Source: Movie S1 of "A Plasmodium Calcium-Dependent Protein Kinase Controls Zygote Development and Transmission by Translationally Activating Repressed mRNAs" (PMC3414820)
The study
The authors work on the rodent malaria parasite Plasmodium berghei. They swap promoters to lower single proteins specifically in the sexual and early mosquito stages, including the kinase CDPK1 and parts of the actomyosin motor complex (the myosin MyoA and its light chain MTIP), and examine development into the ookinete, the stage that crosses the mosquito midgut wall.

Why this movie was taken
To compare the behaviour of living ookinetes from different lines. Parasites from culture were placed in ookinete medium mixed with Matrigel and filmed by time-lapse at 19°C. The images are greyscale transmitted light, with no fluorescent marker. The file appears to join clips one after another, each named at top left: the first is "Wild Type", the last "Pama1-myoa" (myoa under the ama1 promoter, which is silent in ookinetes). The clips between are probably other lines, such as Pama1-mtip and Pclag-cdpk1-gfp, but their identity and order are unsure; follow the labels. Frame interval and scale are not given.

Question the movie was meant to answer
Does the parasite in each line move or change shape, and how does this compare with wild type?

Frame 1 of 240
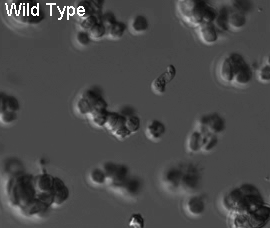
A *Plasmodium berghei* ookinete forms from the zygote in the mosquito's blood meal and must leave it by crossing the midgut wall. In the gliding model built from other work, adhesins at the surface grip the surroundings. MyoA, held with its light chain MTIP in the inner membrane complex beneath the plasma membrane, drives actin and the linked adhesins rearward, so the cell moves apical end first. CDPK1 is a calcium-dependent kinase linked to motility and development. Matrigel gives the parasite a three-dimensional matrix to push through, and the lines made by promoter swap will test whether an ookinete starved of one component can still move or bend.

In this wild-type culture, one elongated cell lies free in the gel between blood-cell clumps and is almost certainly an ookinete. It is gently curved, with a slender, smooth end and a broader end packed with dark granules, probably haemozoin pigment inherited from the female gametocyte. Its shape implies that the zygote has already elongated and polarised, but which end leads is still a guess. The rounded cells around it, mostly clumped, are probably red blood cells, with unconverted parasites possibly among them; they can serve as passive references. A single frame cannot show whether the motor is working.

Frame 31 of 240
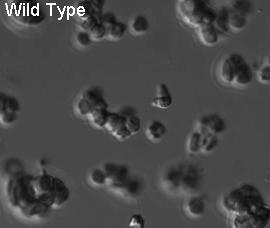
The wild-type ookinete is gliding under its own power, since it advances by a good part of a body length while the blood cells around it stay in place. The end that first looked broad and granular goes in front, so it is probably the apical end. That broadness was at least partly due to viewing angle, because the cell bends into a crescent, then straightens and looks much more even in width.

Progress is quickest early on. The front then stops advancing along its original line and swings sideways, showing a small pointed tip, while the rear keeps creeping up behind it. The body therefore looks shortened and sharply bent, its rear blurred because it probably tilts out of the focal plane. This fits a cell turning in three dimensions, as expected of the corkscrew gliding known in ookinetes, with MyoA probably still pulling the rear into the bend. A flexible pellicle would allow such bending, but the images cannot separate motor force from passive yielding to the gel.

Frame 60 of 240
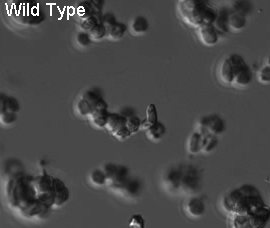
The wild-type ookinete pauses and then resumes gliding, so motility is intermittent in this cell. It first stays almost in place for about ten frames, sharply folded with its pointed tip out to the side. From about frame 41 the same end pushes forward, the body unfolds, and the front covers roughly half a body length to reach the single round blood cell, which barely moves. By the end the whole cell has shifted by a little over half its length. The consistent leading end strengthens the case that it is apical.

The bend shifts from mid-body to a small hook at the rear as the cell advances, as if the rear follows the path opened by the front. This fits adhesins being carried rearward by MyoA while the flexible pellicle conforms to the gel. Near the blood cell the front turns sharply again, into the gap beside the neighbouring clump. The obstacle may deflect it, but its earlier turn in open gel shows that contact isn't required. Both turns go to the same side after a straight run, as a helical path would produce; most motile wild-type ookinetes in Matrigel glide helically (PMC3402405). Two turns seen in one plane cannot establish a helix. The narrowing at the bend could be a squeeze or merely tilt.

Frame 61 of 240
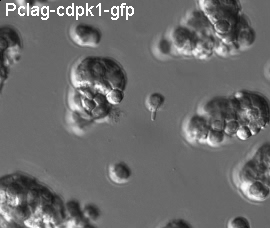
The movie now cuts to a different culture, Pclag-cdpk1-gfp, so nothing here continues from the wild-type cell. The clag promoter replacing cdpk1's own is probably active in blood stages but weak or silent in the zygote, starving the developing parasite of CDPK1. The GFP tag isn't visible in transmitted light.

The likely parasite is the isolated cell with a round, dark body and one thin, straight projection that extends only about half a body width beyond it. It resembles a retort, the intermediate in which a zygote pushes out its future apical end as inner membrane complex and microtubules assemble, before the cell contents move into it. This zygote therefore seems to have polarised without finishing elongation, unlike the slender wild-type ookinete. It may be arrested or merely slower, and a chance overlap of an ookinete with a blood cell isn't excluded. One frame can't show whether it moves. In other work, MyoA first appears in this growing outgrowth rather than in the round body (PMC5663884), so if the projection flexes or pulls the body along, the motor works even in an incompletely formed ookinete.

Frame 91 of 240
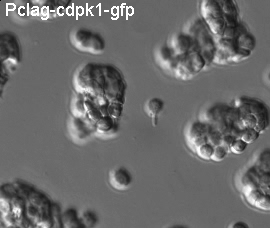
The Pclag-cdpk1-gfp zygote shows no active movement: it neither glides nor bends, and its projection does not lengthen. It shifts slightly, but the separate round blood cell and the nearby pair shift by about the same amount in the same direction, mostly early on, so the gel or stage is drifting. The projection turns by a few degrees at most, which passive rolling could explain, as blood cells within the clumps also shift while the preparation settles.

Over a similar number of frames, the wild-type ookinete had advanced by a good part of a body length, though the frame intervals may differ. The persistent round body and short projection favour a stalled or slow retort, with little sign of contents moving into the outgrowth. Low CDPK1 probably acts on development here, so the stillness may mean the gliding machinery was never completed or switched on. It does not show that CDPK1 directly drives the motor.

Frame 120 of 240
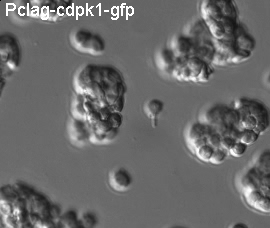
The Pclag-cdpk1-gfp zygote stays inactive to the end of its clip. Its round body keeps its form, and its projection neither lengthens, thickens nor bends. The small shift it makes is matched by the isolated blood cell and the nearby pair, so this is again drift. Wild type also paused but then resumed gliding, whereas this cell shows no active movement in about as many frames. A brief pause is therefore less likely, unless the frame interval was much shorter here.

The absence of flexing means there is no sign of a working motor even in the formed outgrowth. Low CDPK1 has probably left the cell stalled as a retort, although slow growth or a dying cell would look the same.

Blood cells in two neighbouring clumps keep changing position while isolated cells hold still. General settling, suggested earlier, explains this less well; local loosening or a hidden motile parasite are possibilities, but no gliding cell can be identified.

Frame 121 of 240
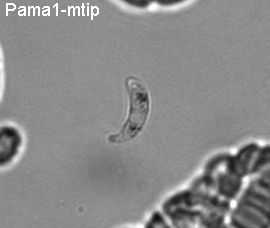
The movie now cuts to a third line, Pama1-mtip, in which the ama1 promoter should leave the ookinete short of MTIP. MTIP binds the tail of MyoA and, in the model from other work, helps hold it in the inner membrane complex. With little MTIP, MyoA may be unanchored or unstable, so the force on actin would not move the cell.

Unlike the retort-like Pclag-cdpk1-gfp cell, this parasite has completed the change to an ookinete: it is an elongated, smooth crescent with two clusters of dark granules, probably haemozoin, and no round zygote body remains. In this cell, then, elongation did not need normal MTIP levels, though some MTIP may persist. The narrow end is hooked, and the blunter end has a clear cap that may be apical, but polarity is uncertain.

The curve may be resting shape and doesn't prove active bending. The blood cells, some stacked in rouleaux, can serve as references for whether it glides or flexes.

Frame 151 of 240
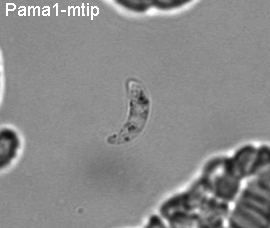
The Pama1-mtip ookinete flexes but does not glide, so it is alive and can change shape without turning that into travel. Its capped end curls inward over the first half of the interval, deepening the crescent, then eases back, while the narrow end loses its sharp hook and shifts direction several times. The nearby blood cells keep their form and share a small common drift. Beyond that drift the parasite gains almost no ground, whereas wild type advanced by a good part of a body length in as many frames.

Dark granules also redistribute, with several becoming distinct near the narrow end. The contents may be displaced as the cell bends, or the crescent may be partly rolling about its long axis, which would exaggerate the apparent flexing.

If MTIP is scarce, MyoA probably cannot transmit enough force to the surface adhesins for propulsion. The bending could come from residual motor activity or from a separate process acting on the cortex or microtubules; these images cannot tell which. A pause remains possible.

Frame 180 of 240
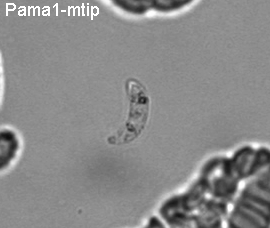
The Pama1-mtip ookinete keeps flexing in place and still makes no headway. Its capped end curls inward early, opens again, curls more weakly later and ends nearly straight, while the narrow end alternates between a slight hook and a straighter tail. The blood cells hardly change, so neither drift nor gel movement explains these bends, and their recurrence makes an active process more likely than elastic relaxation.

Wild type made up for its pause within a similar number of frames, so a brief pause is now a weaker explanation, though frame intervals may differ. Scarce MTIP probably leaves MyoA unable to drive rearward adhesin transport, while some bending persists through residual motor or another cortical force. Weak grip on the gel would look similar.

The pigment granules near the capped end now look more compact, and those in the narrow end rearrange. The concave side never switches, so the cell doesn't spiral as in corkscrew gliding, although slight rocking could contribute.

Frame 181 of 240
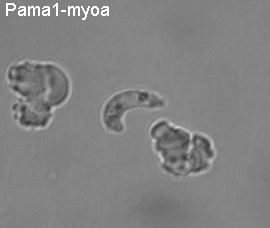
The movie now cuts to the last line, Pama1-myoa, in which the ookinete should be short of the myosin itself rather than its light chain. In the model from other work, MyoA is the motor that pulls actin and the linked adhesins rearward, so its loss should stop gliding at the source.

This parasite, like the Pama1-mtip one, has completed its change to an ookinete. It is a smooth, strongly curved crescent with pigment clusters, probably haemozoin, and no round zygote body is left, so shaping this cell evidently did not need normal MyoA levels. One end tapers and the other is blunter and turned inward, but which is apical is unclear.

The deep curve could be resting shape or a held bend. If the cell flexes as Pama1-mtip did, bending probably needs little MyoA; if it stays rigid, MyoA may also drive bending, although an inactive or dying cell would look similar. The two blood-cell clumps beside it can reveal drift.

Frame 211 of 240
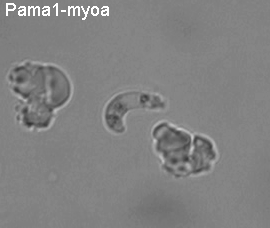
The Pama1-myoa ookinete does not glide, but it does flex: its blunter end flicks outward and curls back several times, near frames 189, 199–201 and 207. Each opening lasts only a few frames and moves the concave edge by about a tenth of the cell's width, while the neighbouring blood cells keep their form. The tapered end hardly changes. The whole cell shifts only as far as both blood-cell clumps do, so that displacement is drift.

The movement is smaller and briefer than the curling of Pama1-mtip, and runs the other way: this cell rests deeply curved and briefly opens, whereas Pama1-mtip curled more tightly for longer spells. If MyoA is scarce, the lack of travel fits a motor missing at its source, yet some bending remains. Residual MyoA, another myosin or cortical force could drive it, with elastic recoil helping the return. The held curve is probably the resting shape, set by the pellicle and its microtubules.

The dark granules in the blunter end also keep rearranging between the openings, while the compact cluster toward the tapered end stays largely in place. Brownian jostling, cytoplasmic movement or a slight roll could move them. The repeated flexing makes a dead cell unlikely, although a pause in gliding remains possible.

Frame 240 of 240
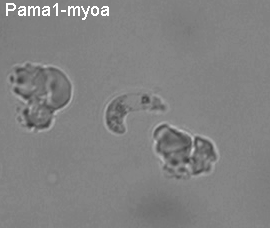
The Pama1-myoa ookinete keeps flexing in place, now more strongly: its blunter end swings outward three times, near frames 216, 223 and 232, and each time curls back within a few frames to roughly its earlier shape. The concave edge moves by up to about a fifth of the cell's width, clearly more than in the earlier flicks. The tapered end hardly changes, and the neighbouring blood cells show only slow drift, so gel movement cannot explain the swings. The cell still does not glide through to the end of its clip.

Like Pama1-mtip, then, this parasite bends repeatedly without travelling, in short outward flicks rather than long inward curls. Scarce MyoA probably removes the rearward pull on adhesins, while bending comes from residual MyoA, another motor or cortical force. One candidate is MyoB, which in other work sits at the extreme apical tip of ookinetes and is not associated with MTIP (PMC4424349), but nothing here shows it acting or shows that the blunter end is apical. The return could be elastic recoil of the pellicle, and slight rolling may exaggerate the swing.

Granules in the blunter end spread out while the cluster near the tapered end stays put, so the contents remain locally mobile. In these single examples, wild type glides, both motor lines flex in place, and the Pclag-cdpk1-gfp retort does neither.

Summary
A *Plasmodium* ookinete must glide to leave the blood meal and cross the midgut wall. In the model from other work, MyoA, held by MTIP in the inner membrane complex, drives actin and surface adhesins rearward, pushing the cell forward. Times are frame numbers because the interval is unknown.

The wild-type ookinete (frames 1–60) glides with one end consistently leading. It advances about half a body length, turns and nearly stops (about 23–41), then pushes on by a little over half a body length, reaching a blood cell and turning to the same side again. The Pclag-cdpk1-gfp parasite (61–120) keeps a round body with one short projection, like a retort, and shows only drift. It probably stalled in development for lack of CDPK1. The Pama1-mtip ookinete (121–180) is fully elongated and repeatedly curls and reopens without travelling. The Pama1-myoa ookinete (181–240) is also elongated. Its blunter end briefly flicks open and recloses throughout the clip, slightly at first (near 189, 200 and 207) and more strongly later (near 216, 223 and 232), without gliding. Scarce MTIP or MyoA therefore probably removes propulsion while sparing cell shaping and some bending.

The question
The movie answers this partly. Wild type both moves and changes shape (frames 1–60). Pama1-mtip changes shape but does not travel (121–180): relative to the slowly drifting blood cells it shifts by only about a twentieth of its length. Pama1-myoa also flexes without travelling, in smaller and briefer movements (181–240). Pclag-cdpk1-gfp does neither, and its shape suggests incomplete development (61–120), so its stillness does not show that CDPK1 drives the motor. Neighbouring blood cells account for the small shifts of the Pclag-cdpk1-gfp and Pama1-myoa cells. The contrast is clear in these examples, but each line has one cell, the frame intervals are unknown and may differ, and protein depletion is not shown. Pauses or poor health remain possible.

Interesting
1. The two motor lines bend differently. The Pama1-mtip cell curls further toward its concave side and holds the curl, for example from about 126 to 140. The Pama1-myoa cell rests deeply curved and flicks its blunter end outward roughly every 7–11 frames from about frame 189. The pellicle or microtubules may set a preferred curve, with force concentrated at one end; apical MyoB (PMC4424349) is one possible source. Confidence is moderate that the movements are real and low on their cause, since rolling could mislead and frame intervals may differ. Three-dimensional imaging with an apical marker, plus actin or microtubule inhibitors, would test this.

2. Pigment granules are locally mobile. In Pama1-myoa, granules in the blunter end rearrange even between flicks, but the cluster near the tapered end stays compact. The cytoplasm may have fluid and confined regions. Confidence is fairly low, because focus or slight roll could contribute. Granule tracking in three dimensions, including in killed cells, would separate Brownian from driven motion.

3. The Pclag-cdpk1-gfp projection stays thin and straight beside a round body, reaching only about half a body width beyond it. Starting the outgrowth may be separable from moving cell contents into it. Confidence is low from one cell. Longer imaging with viability, inner membrane complex and tubulin markers would distinguish arrest, delay and death.

